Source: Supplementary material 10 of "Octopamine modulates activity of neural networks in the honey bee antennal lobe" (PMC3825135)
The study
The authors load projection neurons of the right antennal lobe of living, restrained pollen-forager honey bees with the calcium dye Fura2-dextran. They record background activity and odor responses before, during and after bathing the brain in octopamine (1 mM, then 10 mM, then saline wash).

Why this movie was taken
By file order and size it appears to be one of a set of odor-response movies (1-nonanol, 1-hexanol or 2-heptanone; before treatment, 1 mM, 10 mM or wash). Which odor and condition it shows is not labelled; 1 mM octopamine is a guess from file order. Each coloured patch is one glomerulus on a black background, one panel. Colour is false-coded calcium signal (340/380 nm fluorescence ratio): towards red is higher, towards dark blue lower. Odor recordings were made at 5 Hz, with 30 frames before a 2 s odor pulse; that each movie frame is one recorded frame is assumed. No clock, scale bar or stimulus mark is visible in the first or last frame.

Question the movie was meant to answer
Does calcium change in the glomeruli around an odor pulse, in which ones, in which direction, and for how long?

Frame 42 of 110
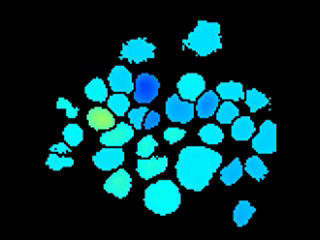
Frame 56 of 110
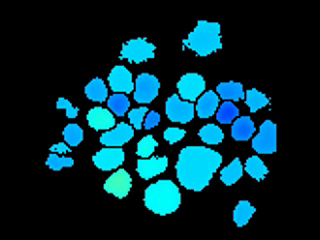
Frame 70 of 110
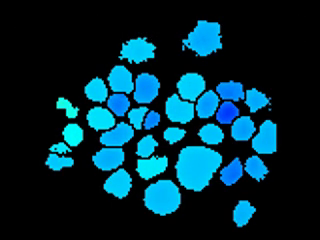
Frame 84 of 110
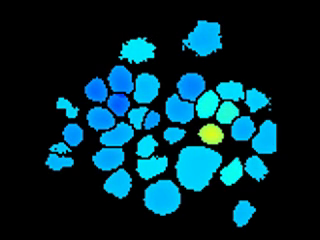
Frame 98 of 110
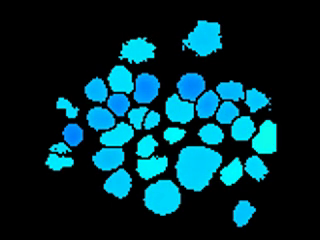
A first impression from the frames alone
The odor-leading glomerulus re-fires in recurrent bouts, without the rest of the odor pattern. Seen: after its odor response ends, this glomerulus is raised again around frames 50 to 53, 68 to 71, 81 to 84 and 99, roughly 13 to 18 frames apart (about 3 s at the assumed 5 Hz). It shows no bout of comparable height in the displayed pre-odor frames. The sustained responder and its neighbours are not re-excited with it and are low at 81 to 84, so this is not replay of the whole odor pattern. Established: altered spontaneous glomerular activity after odor stimulation has been reported in the bee antennal lobe. Inference: odor may leave these projection neurons more excitable or uninhibited, octopamine may favour bursting, or this may be an ordinary spontaneously active glomerulus. Four bouts are too few to claim a rhythm.

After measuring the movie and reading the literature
Irregular flare-ups in one bee odor glomerulus
In one bee whose brain was bathed in octopamine, a single scent-processing unit flared up again irregularly seconds after a scent had gone, but it also flared once before another scent, so an echo of the odor is not shown and jumpier background activity, which the authors report for octopamine, is the likelier reading.

Projection neurons in the bee antennal lobe fluctuate without odor, and the source paper reports that octopamine enlarges those fluctuations. Does the glomerulus leading the 2-heptanone response in 1 mM octopamine re-fire because of the odor?

First, what went against my reading or could not be tested. The no-odor movie shows 0 comparable bouts in this glomerulus in 133 frames of 1 mM and 119 of 10 mM octopamine, although other glomeruli fluctuate there. Its scale is wider and its frame selection unknown. Large excursions in other glomeruli also occur untreated, and their number is not raised at 10 mM. No sham trials or further bees exist, and treatment order was fixed.

The bouts exist, but fewer and less regular than described. The glomerulus sits at 0.34 (maximum 0.37) before odor and peaks at 0.77. Two of four claimed bouts are clear, at 49-54 and as a doublet at 81 and 84-86 reaching about 60% of the odor peak; 99 is marginal and 68-71 unsupported. No rhythm was detected (p = 0.64). Of 33 glomeruli it exceeds its own baseline most. The sustained responder stays low at 81-86 and the large neighbour is flat, which argues against movement; two close neighbours rise partly.

Across odor movies of the same bee, this glomerulus has bouts in 3 of 3 with octopamine and 0 of 3 untreated or washed. In one of those three, nonanol 1 mM, the bout precedes the odor and is as tall. Under octopamine, pre- and post-odor rates cannot be told apart (p = 0.31, low power). The best reading is irregular background activity probably enlarged by octopamine, about 62%. Cause and mechanism are untested. A combined odor-and-octopamine effect stays open at about 23%.

Fig. 3a, 1 mM panel, very probably plots these bouts: a lower-middle row carries a yellow mark about 10.7 s after onset, where frames 84-86 fall, with a fainter mark before it. The text I read does not comment. Recent work finds odor-specific post-odor activity in bee projection neurons, sustained or reversed rather than bursting. What is left as new is a description in 1 glomerulus of 1 bee.

Side note: MOESM14, labelled 2-hexanol, duplicates the nonanol 1 mM movie (r = 0.9998).

Verdict: real flare-ups, but the odor-echo reading is not supported, and this is best treated as an instance of the paper's own finding.

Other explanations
1. Odor plus octopamine leaves this glomerulus transiently more excitable or disinhibited (about 23%). For: more bouts after 2-heptanone than before, in 2 of 2 octopamine 2-heptanone movies, with 0 of 2 before odor in those same movies; 0 comparable bouts in the no-odor movie; its 2-heptanone peak is 0.11 untreated, 0.43 and 0.40 in octopamine (per-movie scales). Against: the bout before odor in nonanol 1 mM; pre/post rates not distinguishable; in wash the odor peak is still 0.33 yet no bout follows.
2. Odor alone leaves recurrent bouts (about 3%). Against: 0 of 3 untreated or wash movies show one, including nonanol untreated, which drives it strongly (0.42).
3. Movement, focus or light scatter (about 8%). For: ROI 12 and 8 rise partly at 84-86; correlation with ROI 12 is 0.51 post-odor, and 0.6-0.8 with several neighbours pre-odor. Against: the large adjacent ROI 24 is flat; the mean of the other ROIs changes by 0.002-0.004; the authors corrected movement and used ratios.
4. Display scaling or video compression (about 4%). Against: two bouts last 3-6 frames; Fig. 3a carries a warm mark at the matching time.
5. Periodic rhythm: not detected; one of four supposed bouts is absent.

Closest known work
PMC3825135 (source, opened) is nearest: same bee; octopamine-increased background fluctuation, measured as SD pooled over glomeruli and bees. Left as new: only the description of post-odor bouts in 1 glomerulus of 1 bee, which Fig. 3a very probably already plots.
PMC11377060 (passages opened): about half of honey bee projection-neuron responses have prolonged or reversed post-stimulus activity, an odor-specific 'aftersmell'. Same: post-odor activity unlike the odor pattern. Differs: sustained and stimulus-specific, no octopamine, not irregular bouts.
PMC5960692 (abstract only): Drosophila post-stimulus calcium and sensory memory.
PMC10299490 (abstract only): glomerular interactions without odor.
Galan et al. 2006 is cited in the source for low spontaneous correlations; not returned by my searches and not read.

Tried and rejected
Rhythm by autocorrelation against block-shuffled data (none found). Global artefact via mean of other ROIs and large neighbour (none). Pre versus post rates under octopamine (not significant, low power). Scale transfer to the spontaneous movie from the SD of the other ROIs (approximate; factor 2.07, or 1.18 if nonanol 1 mM is used; no matching bout). A claim that large excursions are octopamine-only across the antennal lobe was rejected: other glomeruli show them untreated. MOESM14 rejected as control (duplicate). A check gave no output and was rerun as a check.

